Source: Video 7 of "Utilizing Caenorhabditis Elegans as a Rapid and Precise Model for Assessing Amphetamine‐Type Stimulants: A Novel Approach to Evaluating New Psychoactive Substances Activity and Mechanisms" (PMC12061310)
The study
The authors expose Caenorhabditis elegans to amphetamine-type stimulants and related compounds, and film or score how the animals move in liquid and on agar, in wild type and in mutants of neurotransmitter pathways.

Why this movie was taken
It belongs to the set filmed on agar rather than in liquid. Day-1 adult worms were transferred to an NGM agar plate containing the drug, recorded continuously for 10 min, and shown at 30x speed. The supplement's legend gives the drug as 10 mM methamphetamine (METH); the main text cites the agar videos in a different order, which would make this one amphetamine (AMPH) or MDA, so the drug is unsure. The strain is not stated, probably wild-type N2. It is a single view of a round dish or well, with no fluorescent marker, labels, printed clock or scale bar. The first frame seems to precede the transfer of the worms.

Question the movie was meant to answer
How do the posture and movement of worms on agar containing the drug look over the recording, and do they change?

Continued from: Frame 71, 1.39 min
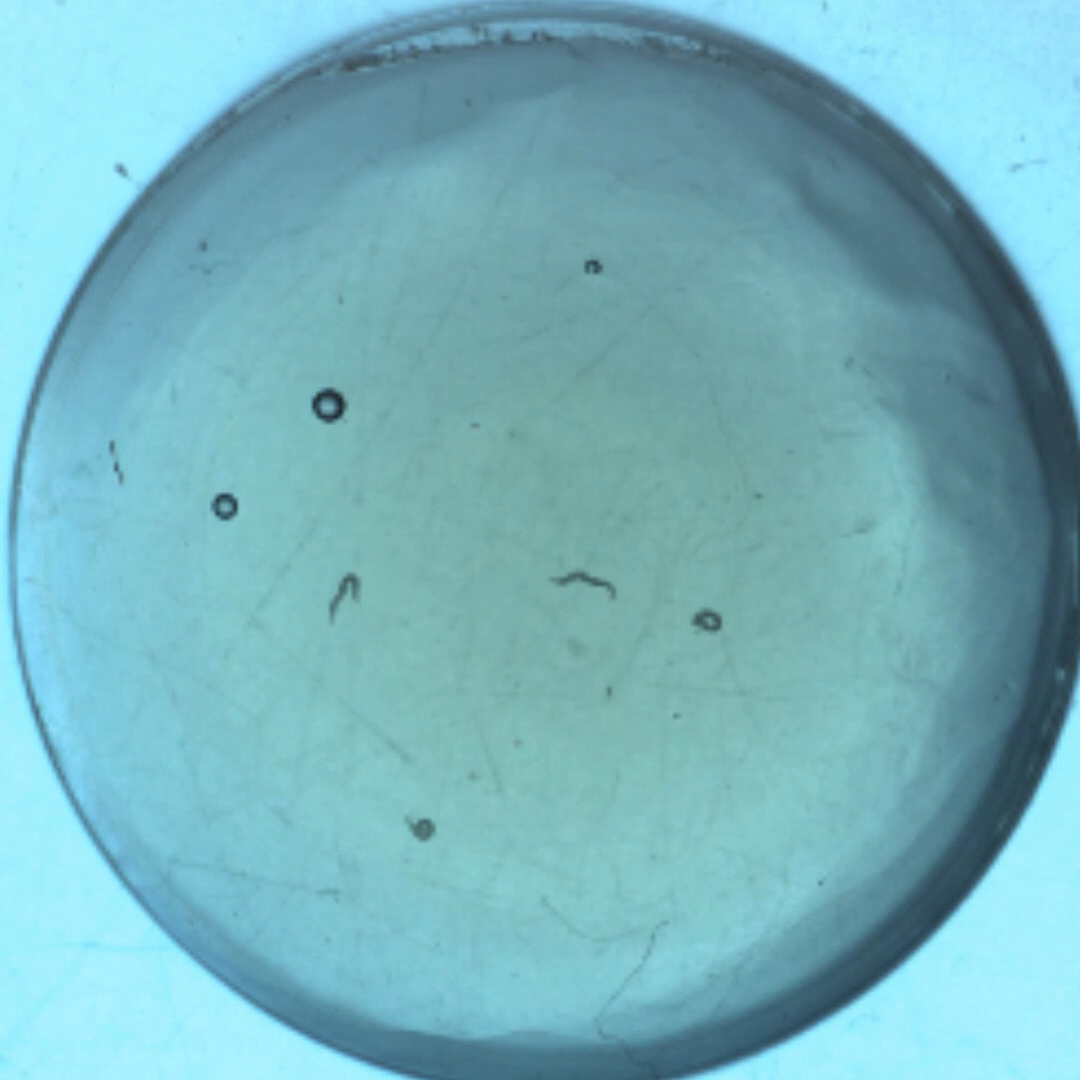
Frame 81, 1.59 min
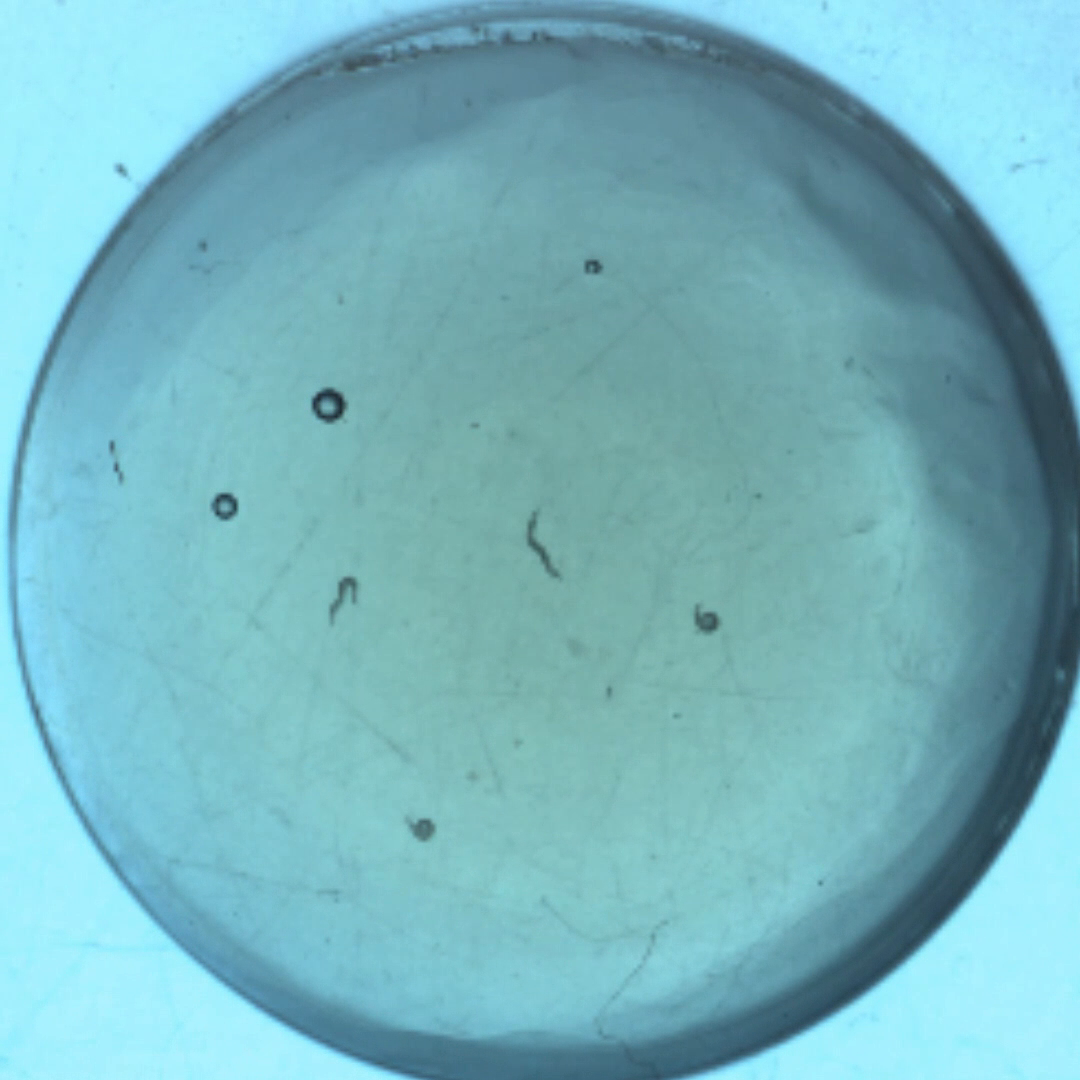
The fourth worm's motor circuit is turning alternating contractions into real travel: bends pass along its body while the leading end steers into a curve, carrying the worm about two-thirds of a body length in about 12 s and turning it through roughly 50–60 degrees. That resembles the second worm's first crawl after transfer, so this success does not rule out a later coil. At about 14 s on the plate it is still open, whereas the third had closed up by then, so onset varies between animals.

The third worm's coil tightens, its central gap largely closing, yet one end reaches out around 1.49 min, tucks back in by 1.53 min and emerges again by 1.59 min. Its paralysis is thus incomplete. If that end is the head, its separately controlled neck muscles may still be swinging while the trunk stays contracted. The second keeps its coil, and the first adjusts its hook slightly without leaving its place.

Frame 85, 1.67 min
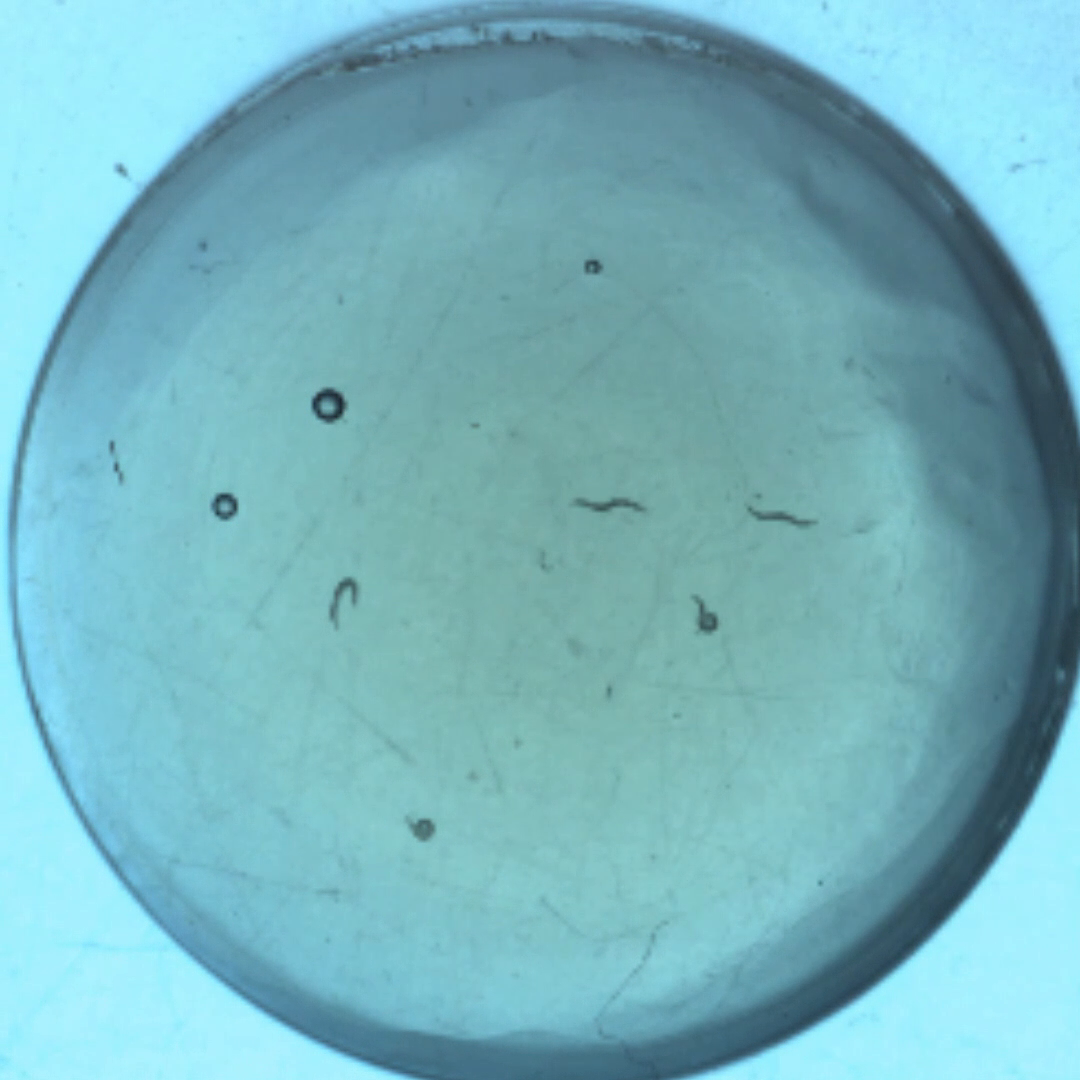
The agar now holds five worms, and two of them have muscles making shallow, alternating bends. At 1.63 min the fourth worm is still bending in place, now as a shallow C. About a second later, as the pick withdraws, that spot holds only a faint mark and two nearly straight adults lie on either side of its withdrawal path. One is probably the fourth worm moved by the pick and the other a newcomer: a body-length shift with a sharp rotation in about a second is too fast for crawling. By 1.67 min both have developed low waves, so handling has not stopped them bending, but which is which is uncertain and exposure time can no longer be assigned.

The third worm tucks its free end in by 1.61 min, stays round, then reaches out farther than before at 1.67 min. This end still alternates while the rest of the coil stays wound, supporting partial paralysis, though vibration from the nearby pick may have prompted the reach. The first worm opens its hook into a rounder arch without travelling, and the second holds its coil.

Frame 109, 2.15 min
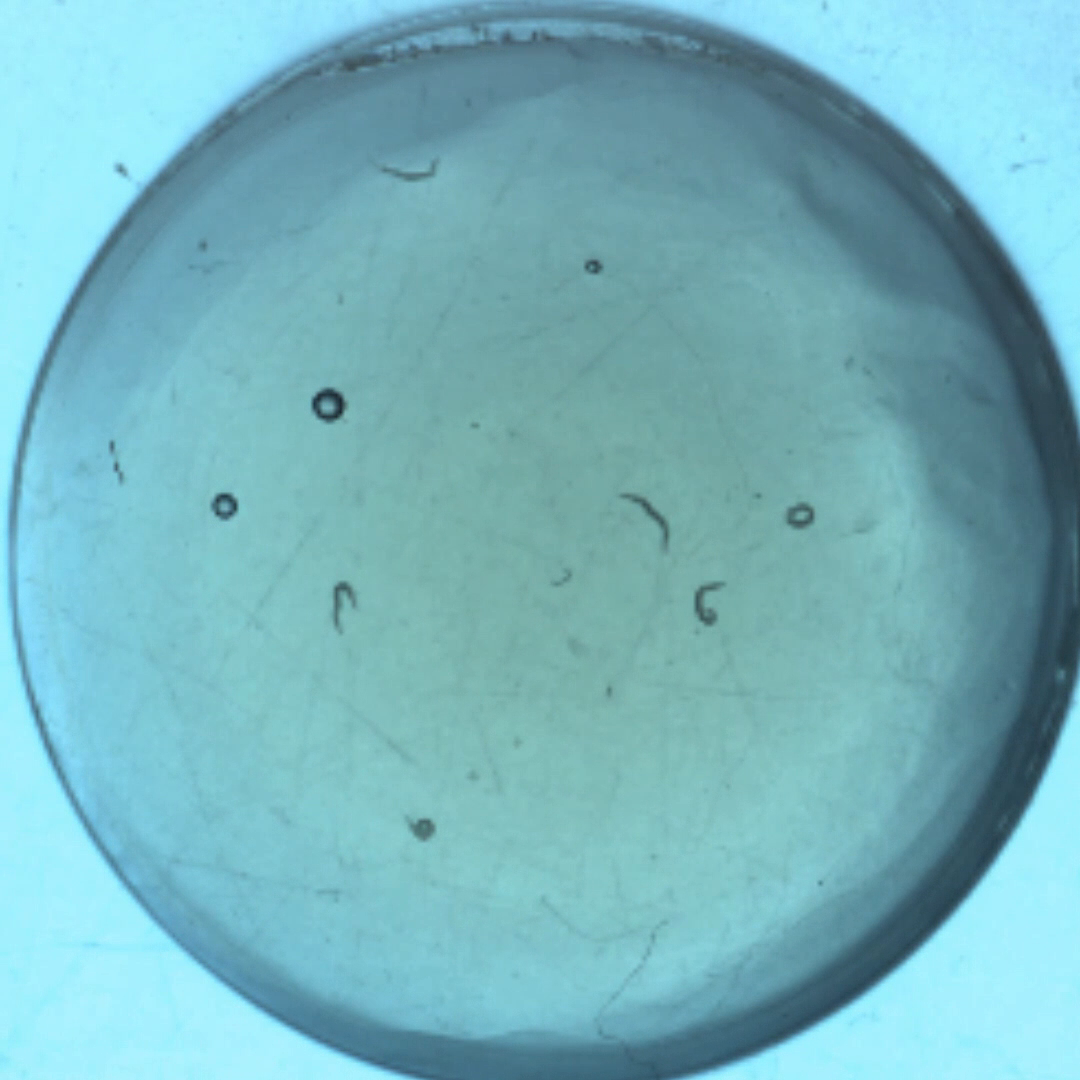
A third adult's motor circuit now loses its alternation and winds the body into a coil. The outer of the two nearly straight worms bends into an S by 1.75 min, hooks one end by 1.83 min, then draws the rest round into a closed ring by 2.07 min. This slow winding repeats the second worm's, supporting a contraction bias that spreads from one strong local bend. Its neighbour instead loses its low waves, settling by about 1.91 min into a broad, nearly stationary arc.

The third worm alternately extends and retracts its free end, closes fully at 2.07 min, then uncoils almost half its body by 2.15 min. Its coil is thus reversible, contrary to my claim that the trunk stays contracted. The first and second barely change.

A sixth adult, on the agar by 1.91 min, bends both ways but hardly travels. The faint mark near the centre changes shape and shifts, so it is probably a young larva carried over.

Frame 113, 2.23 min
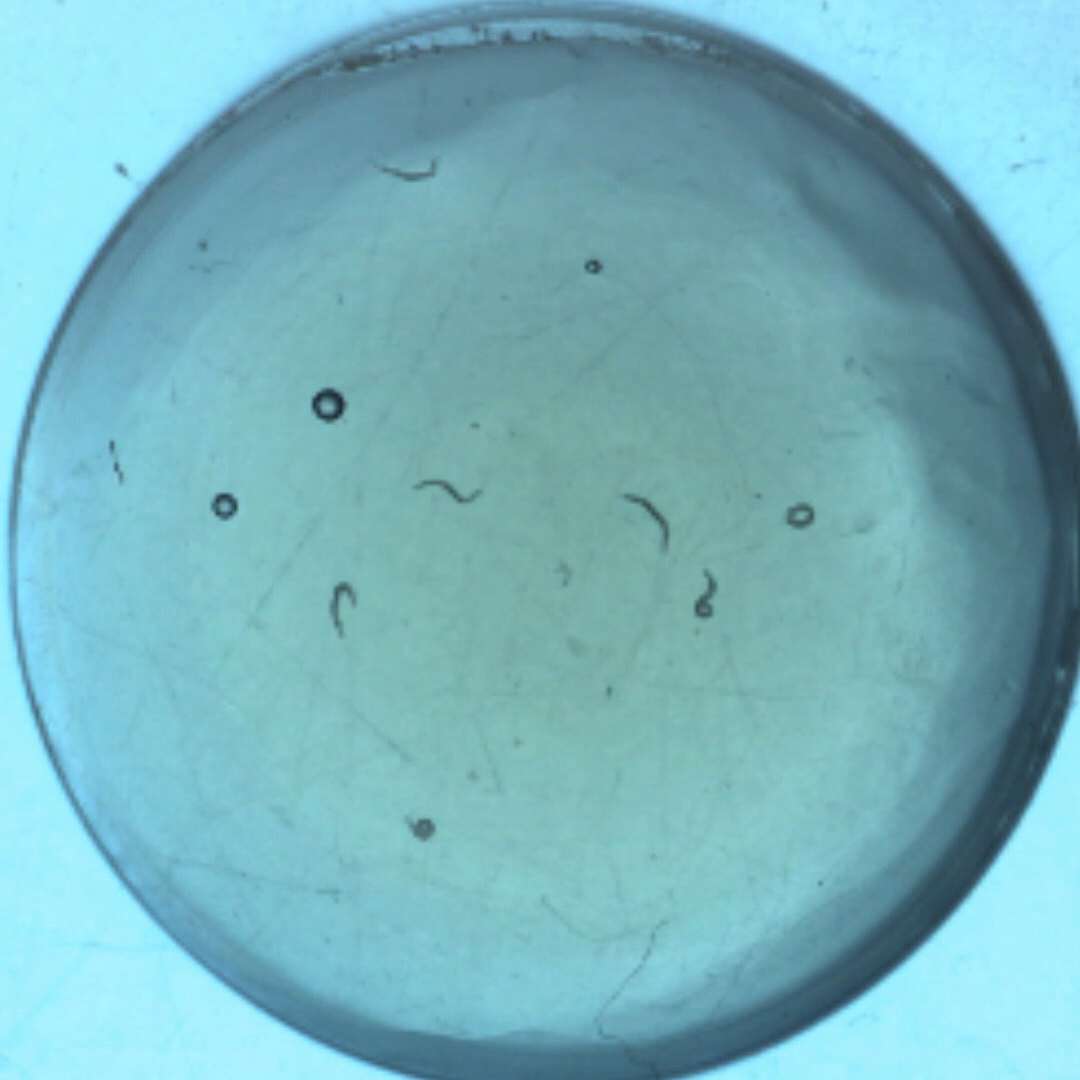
The third worm's motor circuit still alternates along the uncoiled half of its body, while the other half stays wound in a tight loop. The free half swings to opposite sides and through an S over about 5 s, but the worm hardly travels. The swings are under way by 2.17 min, before the pick returns, so vibration alone cannot explain them. Because the moving part is longer than the head and neck, trunk motor neurons probably take part too. The fault thus looks regional: one end may be locked in one-sided contraction, leaving waves nothing to pass into.

A seventh adult is on the agar by 2.21 min, as the pick withdraws, nearly straight, and deepens into an S within about a second, the same competent start as most others. The tiny mark near the centre bends anew in each sample, supporting the larva reading; it is still flexing more than half a minute after it appeared. The ringed, coiled and hooked adults barely change, and the adult with the broad arc stays in place.

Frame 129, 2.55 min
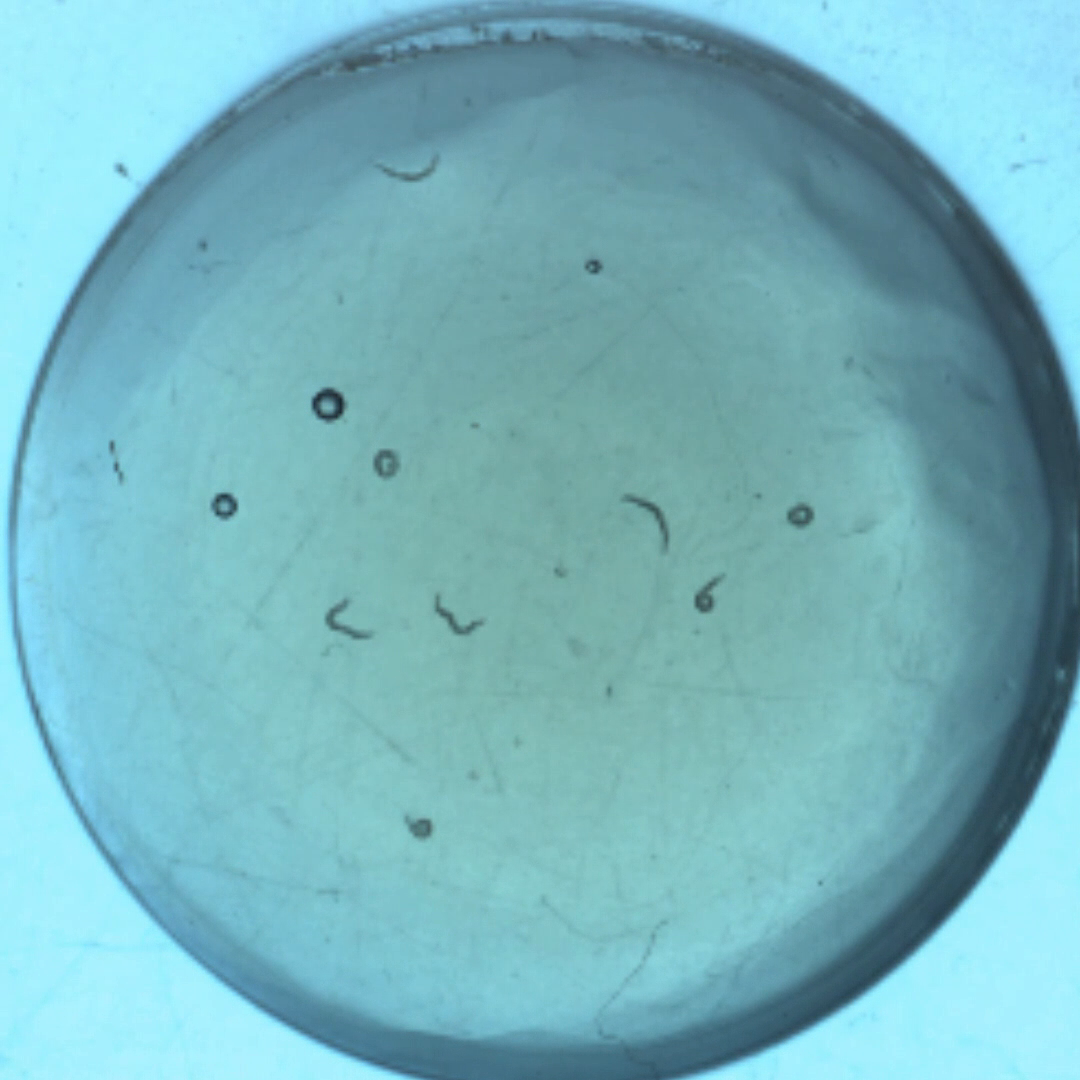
The seventh worm's motor circuit goes from crawling to a one-sided wind within seconds, the clearest case so far. It passes alternating bends and travels about two-thirds of a body length by roughly 2.37 min, curls in place, nearly closes by 2.41 min and is a tight ring by 2.55. It closes about 12–17 s after it appeared, much like the third worm. Such speed is surprising for drug crossing the cuticle; exposed sensory neurons detecting the drug could contribute, although an ordinary avoidance turn should reopen.

The first worm does the reverse. Hooked in one place for nearly two minutes, it opens to a C by 2.35 min and by 2.51 zigzags with bends to both sides, so long exposure does not simply silence it. The sixth stopped alternating by about 2.1 min and holds one shallow curve. The second worm's coil is not rigid either: one end extends by 2.35 min and rewinds by 2.45. The third still swings its free end. The probable larva curls into a ring, then a compact dot. An eighth adult, set down at 2.43 min, bends both ways; two more tiny, squirming marks arrive beside it, probably larvae carried over.

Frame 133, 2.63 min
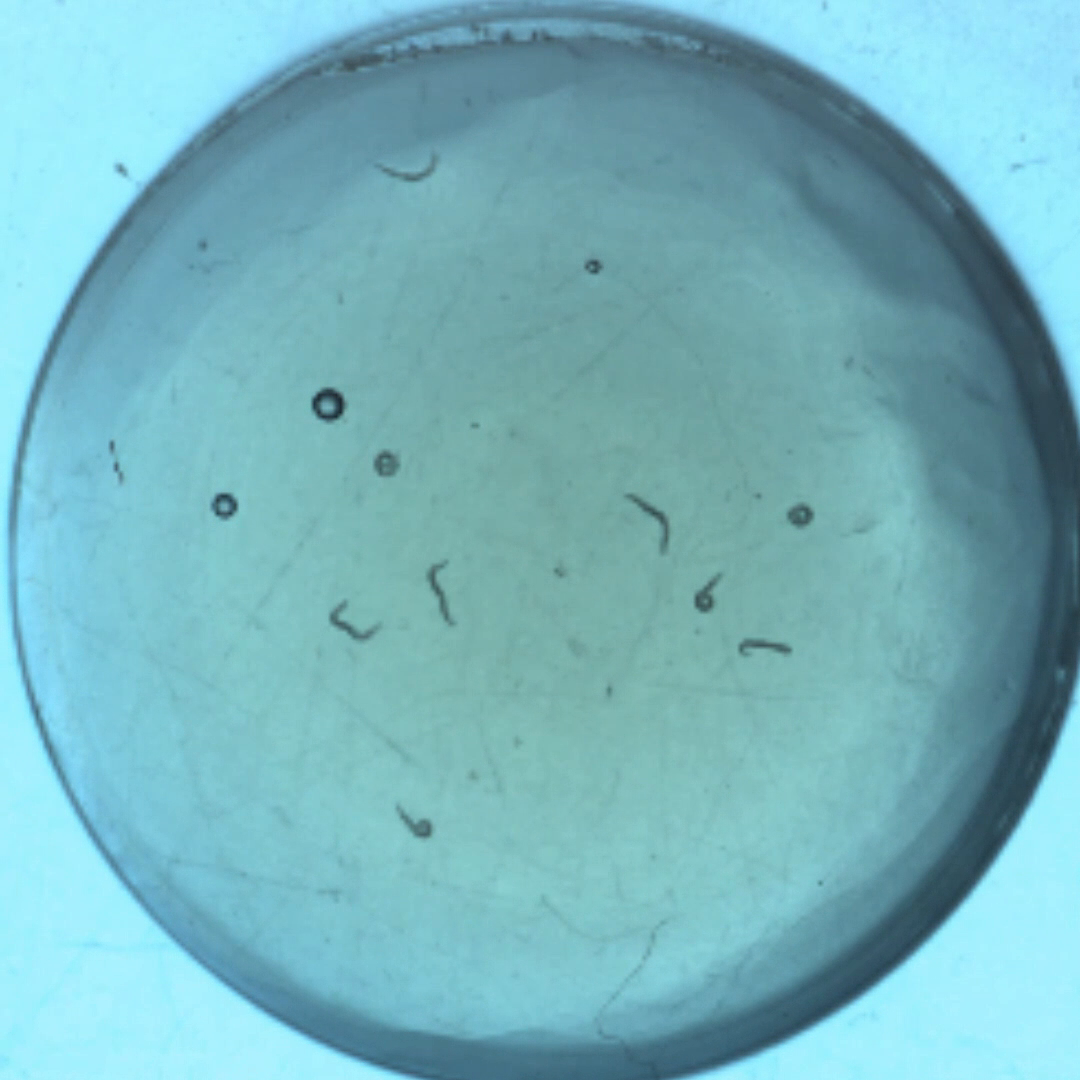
The motor circuit still produces alternating bends in the most recent arrivals and in the longest-exposed worm, while the wound adults keep only part of theirs. The eighth worm runs quickly from a W through a U to an S, then straightens except for one hooked end. It swings its body axis round by about 60 degrees and moves nearly half a body length in 5 s. Bends are thus propagating and steering it, whereas the first worm, now more than two minutes on the drug, keeps switching between zigzag and C in almost the same place. The sixth stays in its fixed shallow curve.

A ninth adult is on the agar by 2.61 min, nearly straight with one end hooked, and that hook curls slightly further by 2.63 min. It is too early to tell a head bend or handling posture from the start of a coil.

The isolated coil, probably the second worm, extends about a third of its body from 2.61 min, another partial relaxation like the one at 2.39 min, though the pick's visit may have prompted it. The neighbouring coil's free end shifts only slightly, and the ringed adults stay closed.

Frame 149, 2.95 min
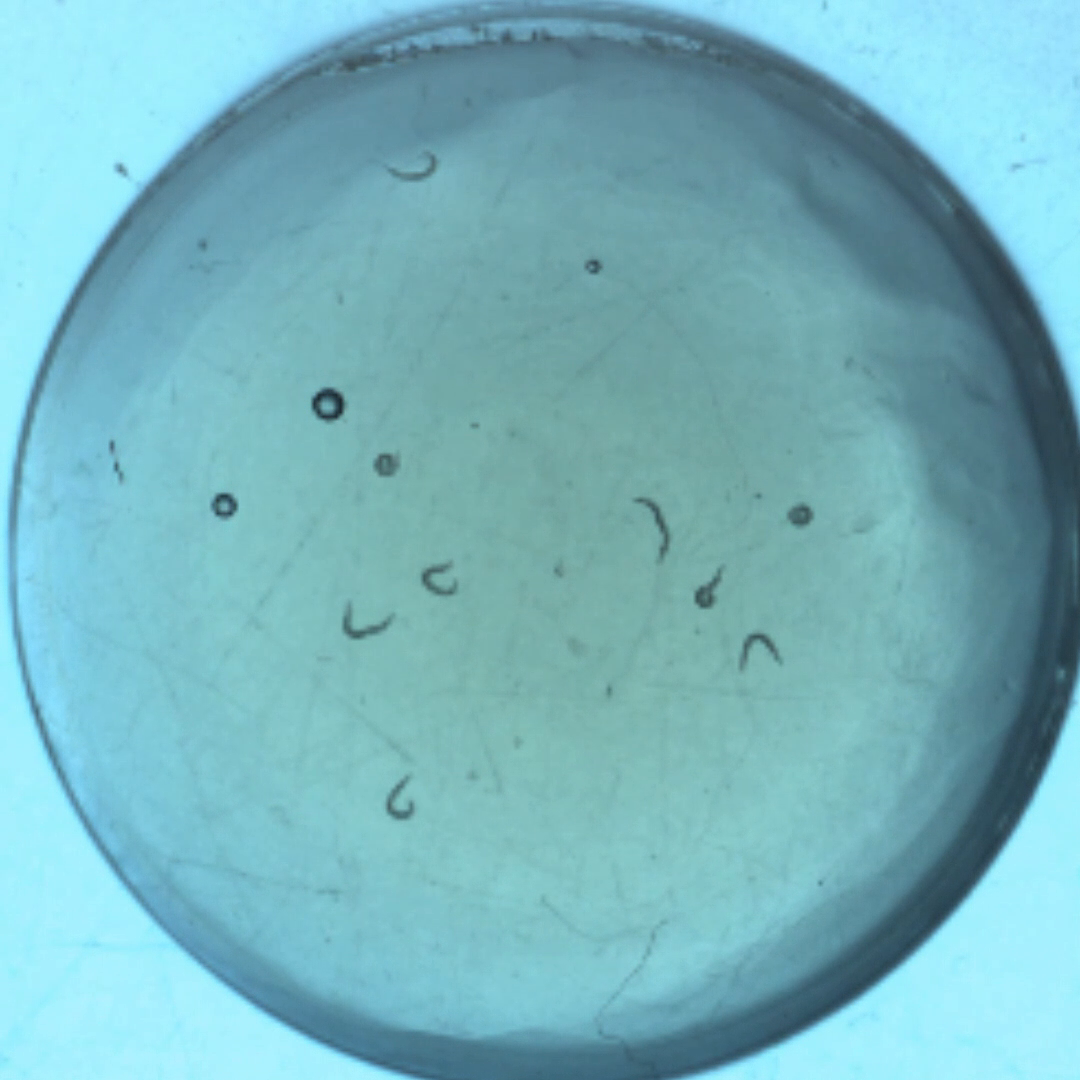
The one-sided bias now spreads through the newer arrivals, while the isolated coil, probably the second worm, shows that its bias can be released repeatedly. It unwinds into a J by 2.73 min, is a compact ball again at 2.79, reopens by 2.89 and is curling once more at 2.95. No pick is visible and no worm is added, so the vibration I suggested earlier is less likely the cause. Two cycles about 10 s apart suggest that rhythmic motor output persists on top of a sustained contraction bias. The unwinding shifts this worm by about a third of a body length, without sustained crawling.

The ninth worm's hook was not the start of a fast coil: its other end bends the same way by 2.69 min, and the body deepens into an arch over some 15 s. The eighth loses its opposing bend, going from an S to a C by 2.89 min. The first worm's zigzag gives way to one dominant bend by 2.95, and the sixth's curved end starts to roll inward.

One tiny mark brought in with the eighth worm behaves quite differently: it moves off steadily, about half an adult body length in 20 s, so it is probably a larva crawling normally on the same drugged agar.

